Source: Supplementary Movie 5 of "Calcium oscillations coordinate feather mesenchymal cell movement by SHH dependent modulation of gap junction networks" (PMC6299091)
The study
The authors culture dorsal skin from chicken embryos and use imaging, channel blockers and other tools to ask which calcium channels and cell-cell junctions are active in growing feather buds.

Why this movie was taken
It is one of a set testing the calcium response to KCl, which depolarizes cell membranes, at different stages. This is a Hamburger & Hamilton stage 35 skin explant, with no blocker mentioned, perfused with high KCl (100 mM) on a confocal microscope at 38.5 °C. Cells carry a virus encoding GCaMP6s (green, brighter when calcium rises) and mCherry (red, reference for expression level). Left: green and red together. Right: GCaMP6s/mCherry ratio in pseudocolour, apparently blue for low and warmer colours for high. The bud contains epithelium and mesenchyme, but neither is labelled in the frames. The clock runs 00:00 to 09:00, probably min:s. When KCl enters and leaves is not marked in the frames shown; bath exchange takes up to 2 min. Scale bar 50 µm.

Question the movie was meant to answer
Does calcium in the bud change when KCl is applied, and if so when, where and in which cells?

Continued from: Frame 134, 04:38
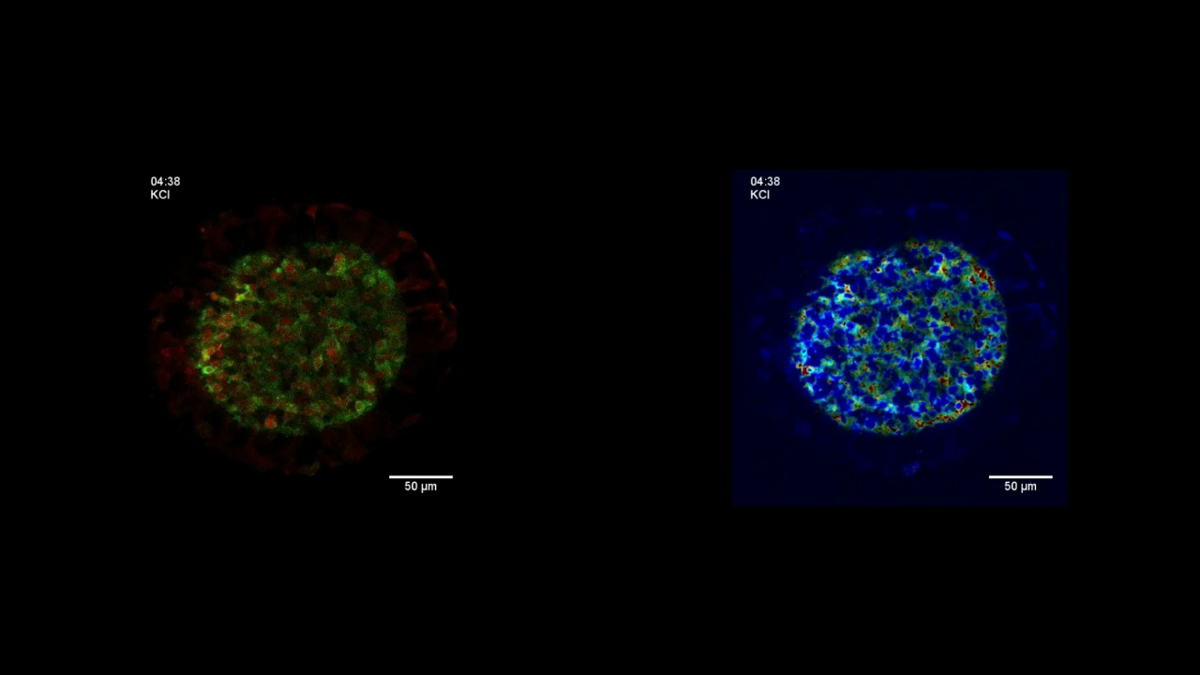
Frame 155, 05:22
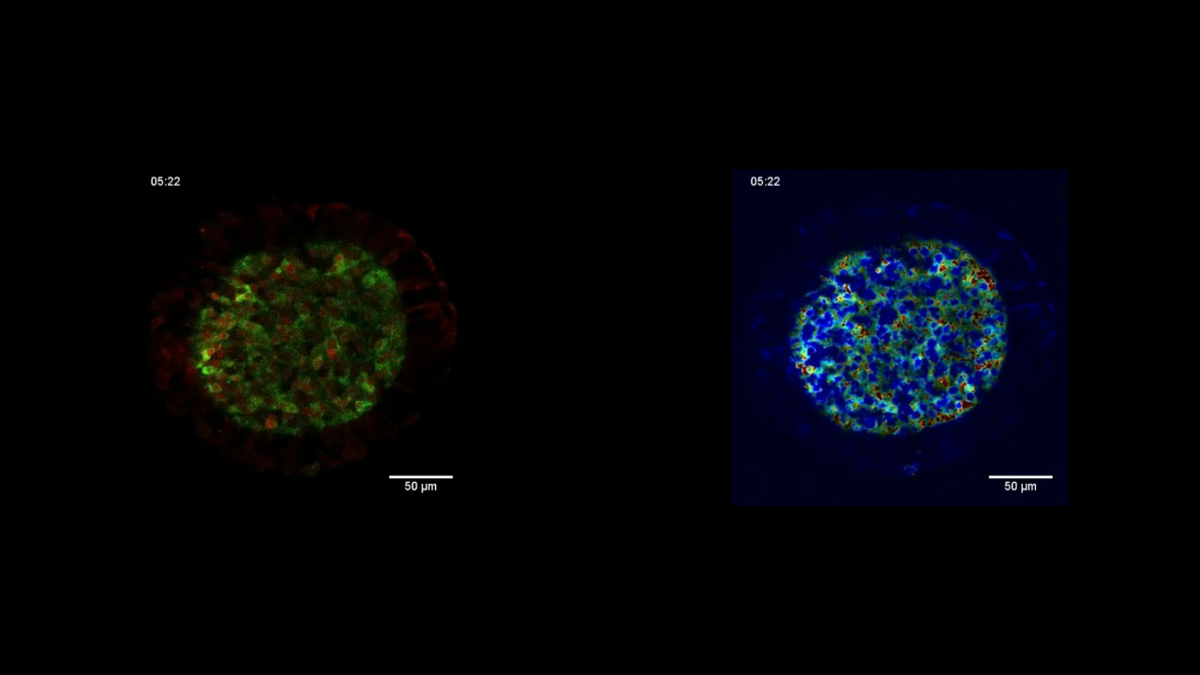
The core cells are approaching a plateau, with calcium entry or release now nearly matched by removal. From 04:38 to 05:22 the cytoplasmic mesh stays raised throughout. Core GCaMP6s gains only about 6% more, levelling off by about 05:10 at roughly six times its pre-KCl level. High-ratio patches gain a little inside the core and along the mCherry-poor rim, but part of this late gain is only in the ratio, because mCherry dims by a few percent.

The KCl label disappears at 05:03, yet no clear decay has begun by 05:22. Exchange takes up to 2 min, so potassium around the cells is probably still high and voltage-gated channels may still be open. This persistence therefore cannot yet separate continued entry from slow clearance or store release. If depolarization sustains the signal, calcium should fall as potassium washes out and membranes repolarize.

The outer zone went through the whole labelled KCl period without a general rise, apart from the brief early pulses at its margin, so the response remains core-selective.

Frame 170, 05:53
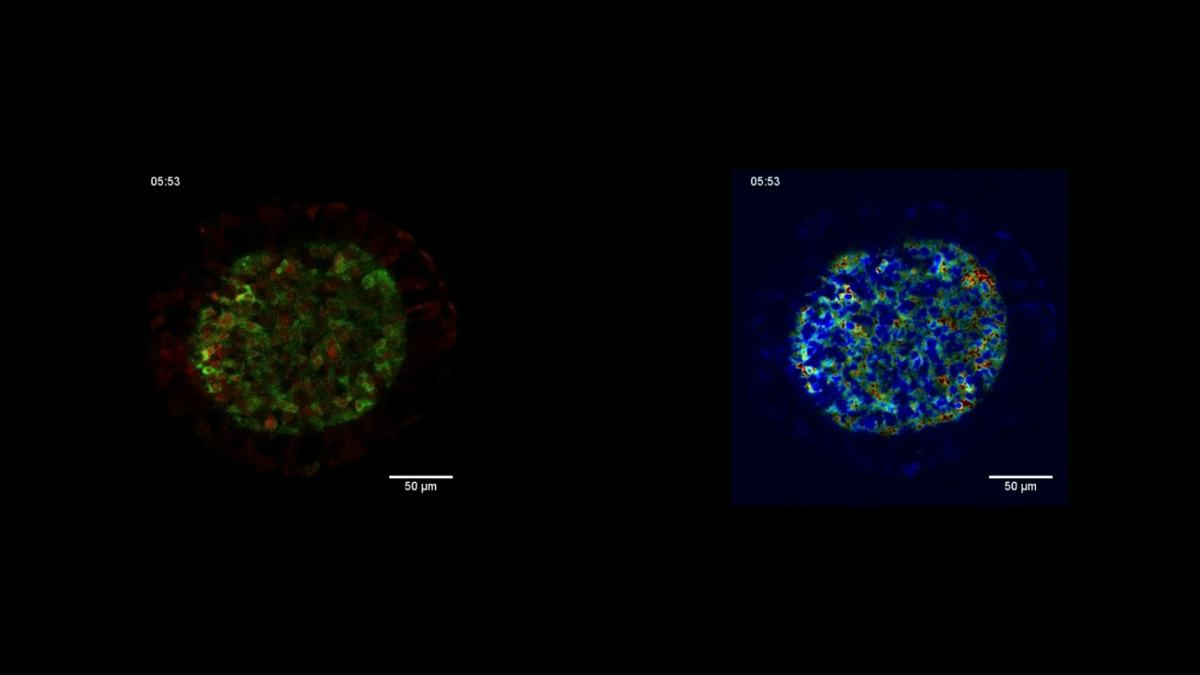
The core cells are holding calcium near its plateau, with supply and removal nearly balanced for about 50 s after the KCl label went off. The cytoplasmic mesh stays raised throughout the core and individual high-ratio specks flicker without a trend. Core GCaMP6s slips by about 8% from 05:22 to 05:53, but mCherry slips almost as much, so the ratio loses only about 2%. Much of the dimming is therefore probably shared, from a small focus change or bleaching, and any true recovery is only starting.

A small cluster on the mCherry-poor rim behaves differently: its high-ratio area fills in by 05:38 and stays high, and its GCaMP6s reaches its own maximum only at about 05:43. Those cells may have more sustained entry or weaker clearance.

Potassium may still be washing out, so the plateau fits channels still held open, but slow pumping or store release remains possible. The outer zone stays quiet.

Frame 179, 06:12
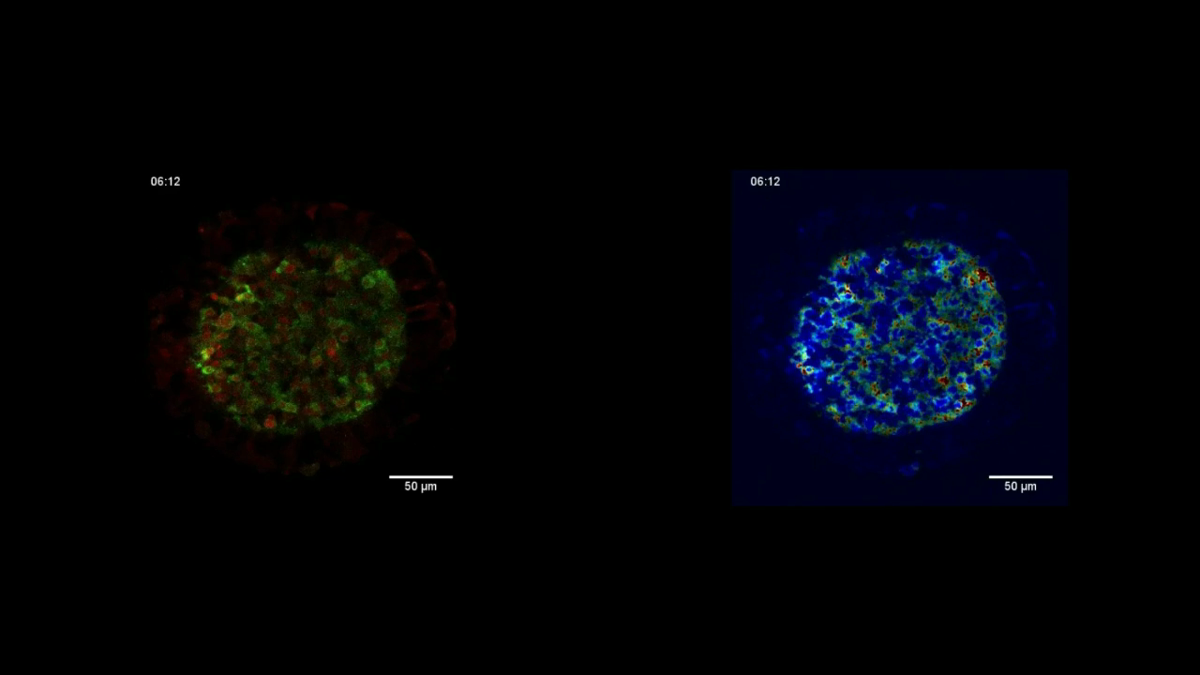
The core cells are clearing calcium: removal now exceeds supply, about 70 s after the KCl label went off. Core GCaMP6s has fallen by 15% since 05:53, while mCherry has lost only about 4%, so the fall is real and already faster than the slow drift of the plateau. The cytoplasmic mesh thins through the centre, and the high-ratio band along part of the rim breaks into spots. The outer zone's mCherry dims a little too, so a small focus change may contribute, but the ratio should cancel dimming shared by both reporters.

The delay fits potassium washing out, membranes repolarizing and voltage-gated channels closing, while plasma-membrane and store pumps lower calcium. Channel inactivation or emptying stores could produce the same decline.

Recovery is uneven: the persistent cluster on the mCherry-poor rim and an interior patch near it remain close to their own maxima, so those cells probably clear calcium more slowly or still admit it. The outer zone shows no general response.

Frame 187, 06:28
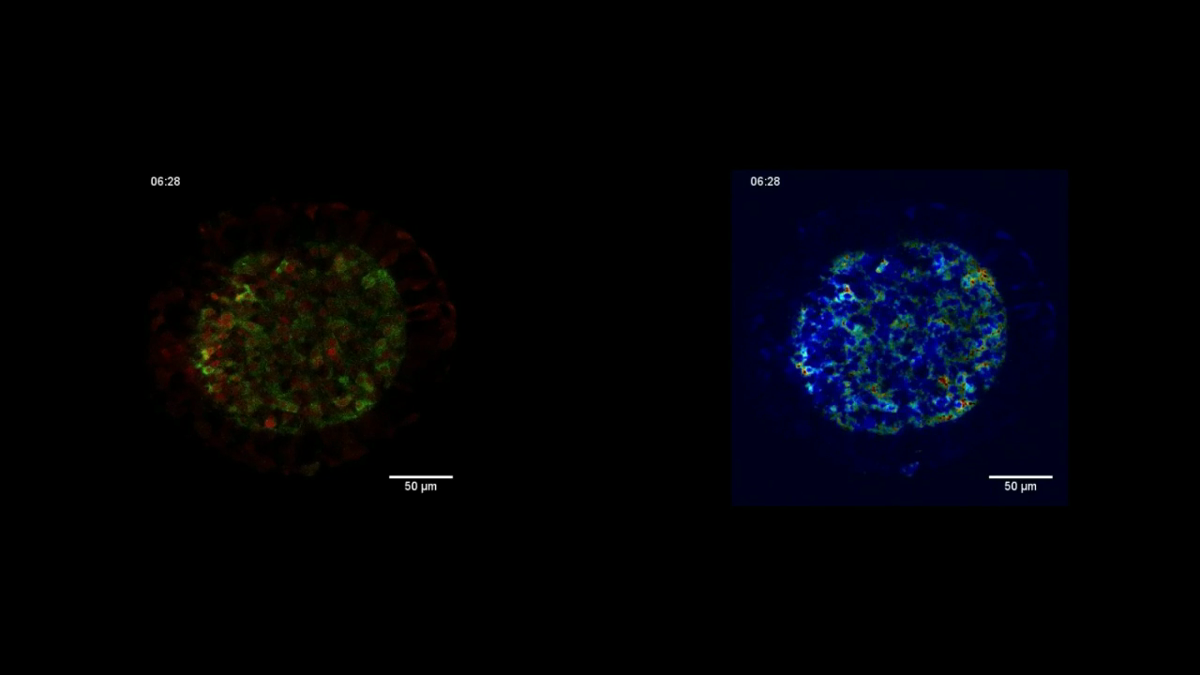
The core cells are now clearing calcium at their fastest yet, about 85 s after the KCl label went off: GCaMP6s falls another 18% between 06:12 and 06:28 while mCherry falls about 4%, so a focus shift is now a weak explanation. The cytoplasmic mesh cools and thins through the centre and along much of the rim. The fall has no moving front, and opposite sides of the core decline within a few seconds of each other, as if cells recover in parallel rather than by a signal passed between neighbours.

The persistent cluster on the mCherry-poor rim now joins in, falling between 06:19 and 06:28. Its cells therefore lag in recovery rather than holding calcium indefinitely. The interior patch near it stays high, as do a few cells on the mCherry-rich flank in the ratio.

In mouse neurons GCaMP6s fluorescence halves within about 0.5 to 2 s of a response ending (PMC4177405), so this much slower decline probably reflects gradual potassium washout and channel closure, with pumps gaining ground. Inactivation or store depletion remains possible.

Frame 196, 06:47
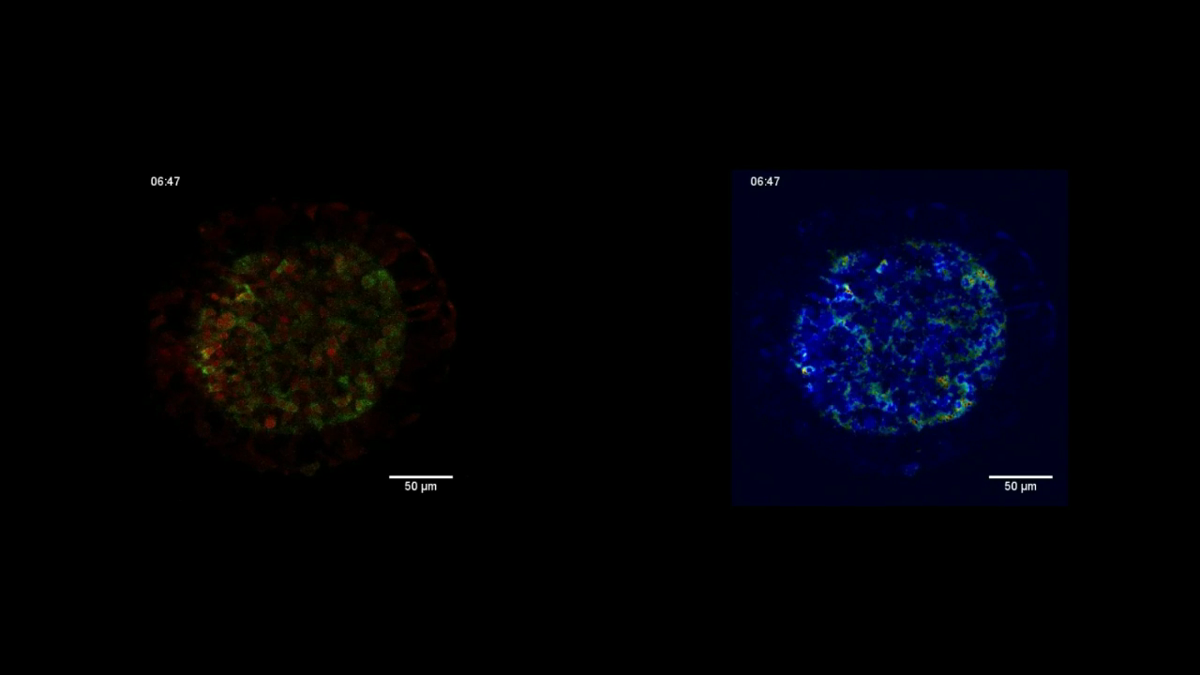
The core cells keep clearing calcium, and by 06:47, about 100 s after the KCl label went off, GCaMP6s over the core retains only about 40% of its rise. The fall is nearly parallel everywhere. The deep centre is slightly ahead, with about a third of its rise left, while the rim on both sides keeps a little over 40%, a difference of several seconds. In the ratio the contrast looks larger, because cells along the mCherry-poor rim reached the highest values and so stay visible longest. mCherry changes little, so the fall is real.

A centre that recovers slightly ahead of the rim argues against potassium leaving inward from the rim as the sole control, because rim cells would then recover first.

A few groups of cells really are slower. The cluster on the mCherry-poor rim keeps just over half of its own rise, and the interior patch about two thirds, despite some flicker in the ratio. These cells probably admit calcium for longer or clear it more slowly. Near-universal decline suggests reversible loading rather than damage, with pumps outpacing closing channels, although inactivation or store depletion would look similar. Recovery is still incomplete.

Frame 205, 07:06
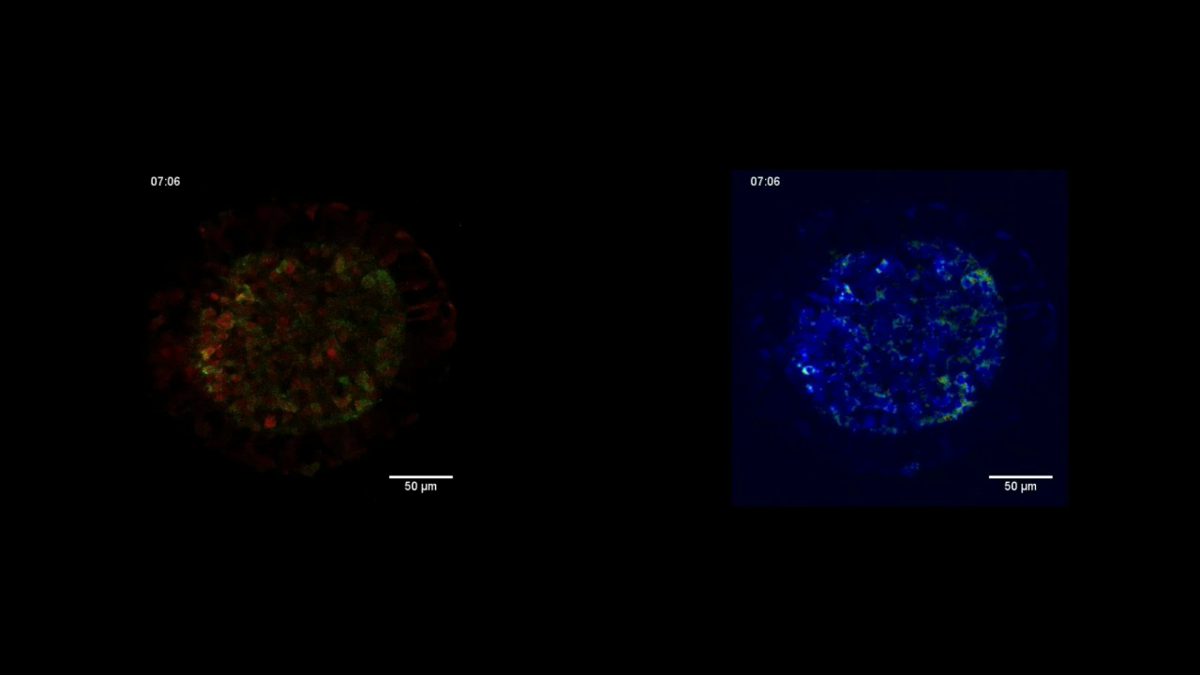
The core cells are still clearing calcium, and they do so gradually: from 06:47 to 07:06 the cytoplasmic mesh thins to scattered strands through the centre and the mCherry-rich flank, while GCaMP6s falls to about 28% of its rise and mCherry changes little. The interior patch is the slowest, still holding about half of its own rise and fading unevenly.

Cells along the mCherry-poor rim keep the highest ratio, though their band narrows to spots. On the mCherry-rich flank, one cell keeps a raised ring of cytoplasm around its nucleus, lower than before and only a little behind the core average. These cells probably clear calcium slowly or still admit some.

About two minutes after the KCl label went off, bath exchange should be nearly complete. The remaining calcium therefore more likely reflects slow pumping, a few channels closing late, or potassium trapped between packed cells than KCl still in the bath. The outer zone stays quiet.

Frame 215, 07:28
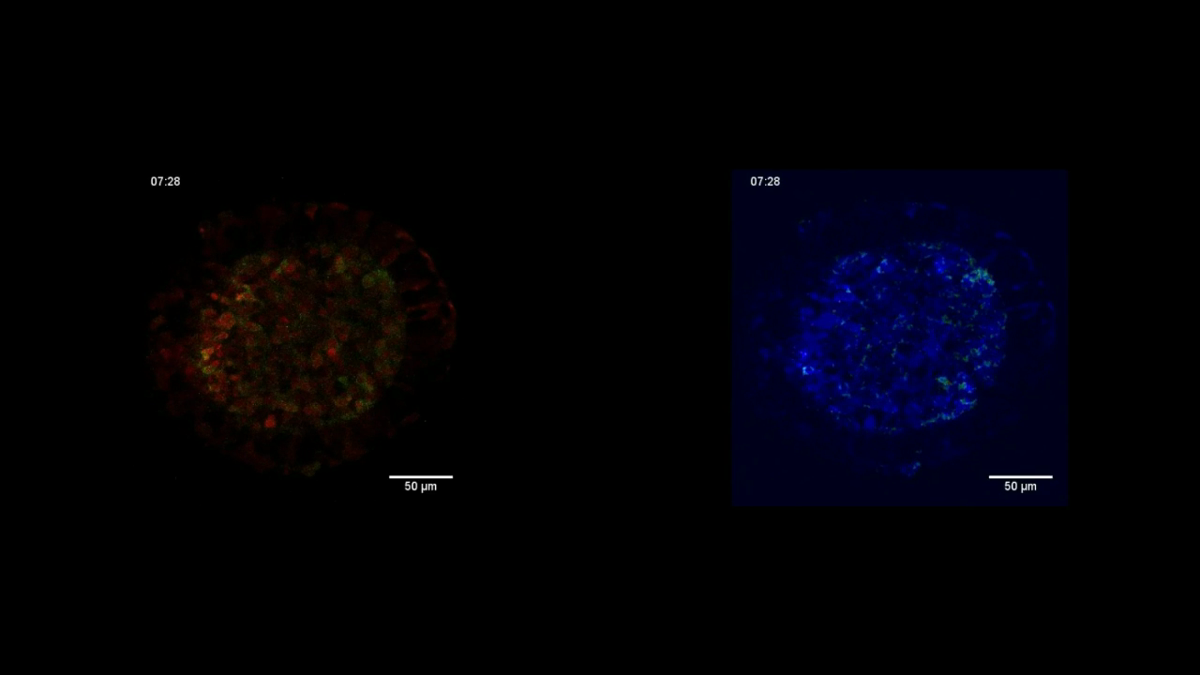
The core cells have cleared most of their calcium load and are nearing rest, about two and a half minutes after the KCl label went off: GCaMP6s keeps only about a fifth of its rise. From 07:06 to 07:28 the strands in the centre and the mCherry-rich flank shrink to isolated specks, while mCherry largely holds. The ringed cell on that flank keeps its bright cytoplasm until about 07:22, then dims, so even this slow cell is recovering.

The ratio remains highest along the mCherry-poor rim and in the interior patch, though both have fallen. These late cells were not the first to be recruited. The interior patch also climbed more slowly than the core average during KCl, and across the core, places that rose later tended, weakly, to fall later, as did places with a larger rise. Cells that are slow in both directions could see potassium change more slowly around them or handle calcium more slowly, while a larger load simply takes longer to pump out. GCaMP6s responds steeply to calcium, so the darkened centre may still hold slightly more than resting calcium.

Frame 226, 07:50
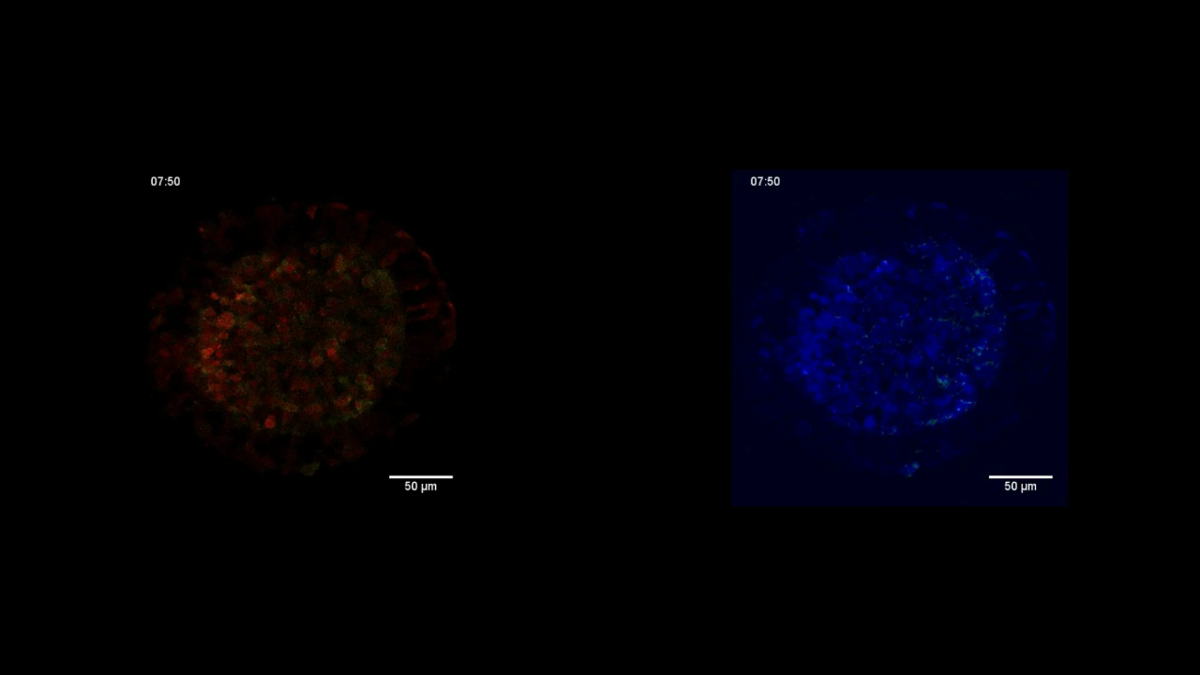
The core cells are finishing recovery, and now even the strongest responders are giving up their calcium, about 165 s after the KCl label went off. From 07:28 to 07:50 the high-ratio clusters along the mCherry-poor rim break into faint spots. The nearby interior patch stays raised at 07:31 and then fades, and the slow cell on the opposite flank loses its ring, flickering until it is nearly gone by 07:50. GCaMP6s weakens in these places while mCherry still marks the cells, so they are still in view and have cleared calcium. Over the whole core about an eighth of the rise remains.

Repolarization probably helps in two ways: it closes voltage-gated channels and, if these cells carry sodium-calcium exchangers, it restores the voltage that favours calcium export. Store pumps could also contribute.

More specks remain than before KCl, mainly on the mCherry-poor side, so recovery is close but incomplete. The outer zone shows no delayed general rise, which makes slow potassium arrival there very unlikely.

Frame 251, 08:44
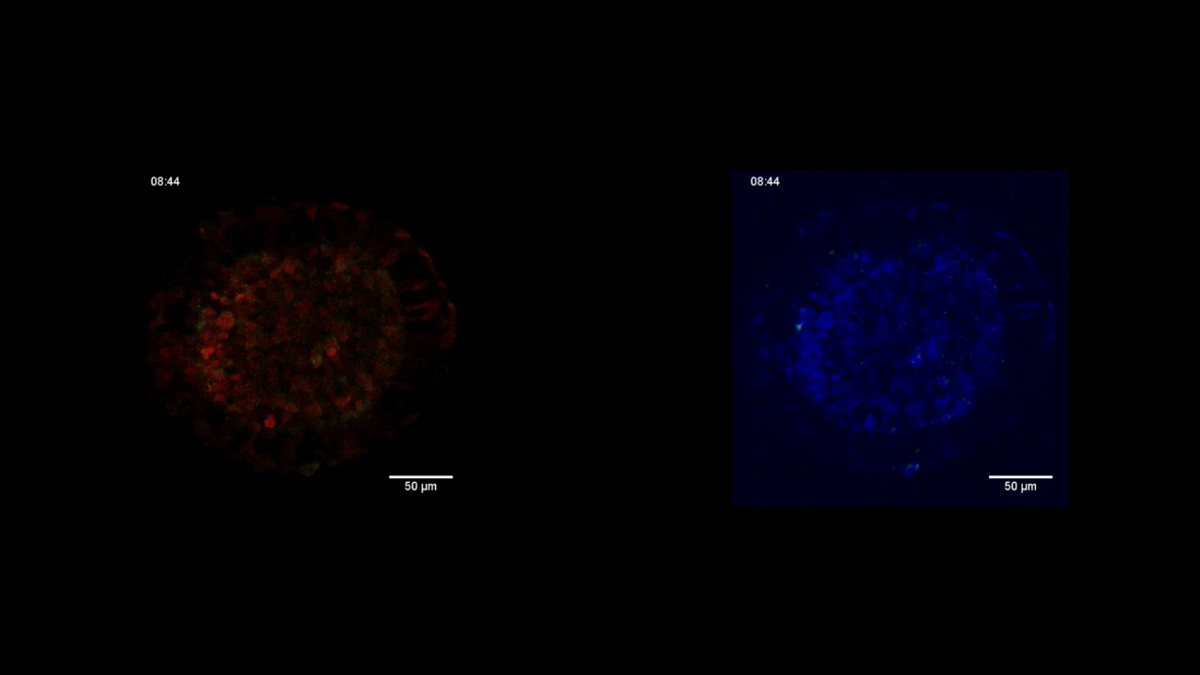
The core cells have brought calcium back close to its resting level, about three and a half minutes after the KCl label went off, with only about 4% of the GCaMP6s rise left. From 07:50 to 08:44 the strongest responders, along the mCherry-poor rim, shrink from clusters to faint specks, and the last strip of that rim holds until about 08:25. mCherry persists, so the load was reversible and pumping has outlasted influx.

Against this quiet background, single cells now pulse on their own, at different times. One near the core's margin brightens from about 08:09, doubling its GCaMP6s, and is over by about 08:25; a spot just beside it pulses at 08:38 to 08:44. The strongest, at the edge of the mCherry-rich flank, is bright by about 08:22, stays high through 08:38 and is fading by 08:44. Another, in the interior, rises more weakly from about 08:25 and is still up at 08:44. A cell next to the strongest one brightens slightly, but nothing spreads through the core. With most potassium presumably gone, these are probably spontaneous transients, from store release or brief channel opening, although stress after KCl is possible. They make a spontaneous origin more plausible for the outer cells that pulsed around 02:25 to 02:31.

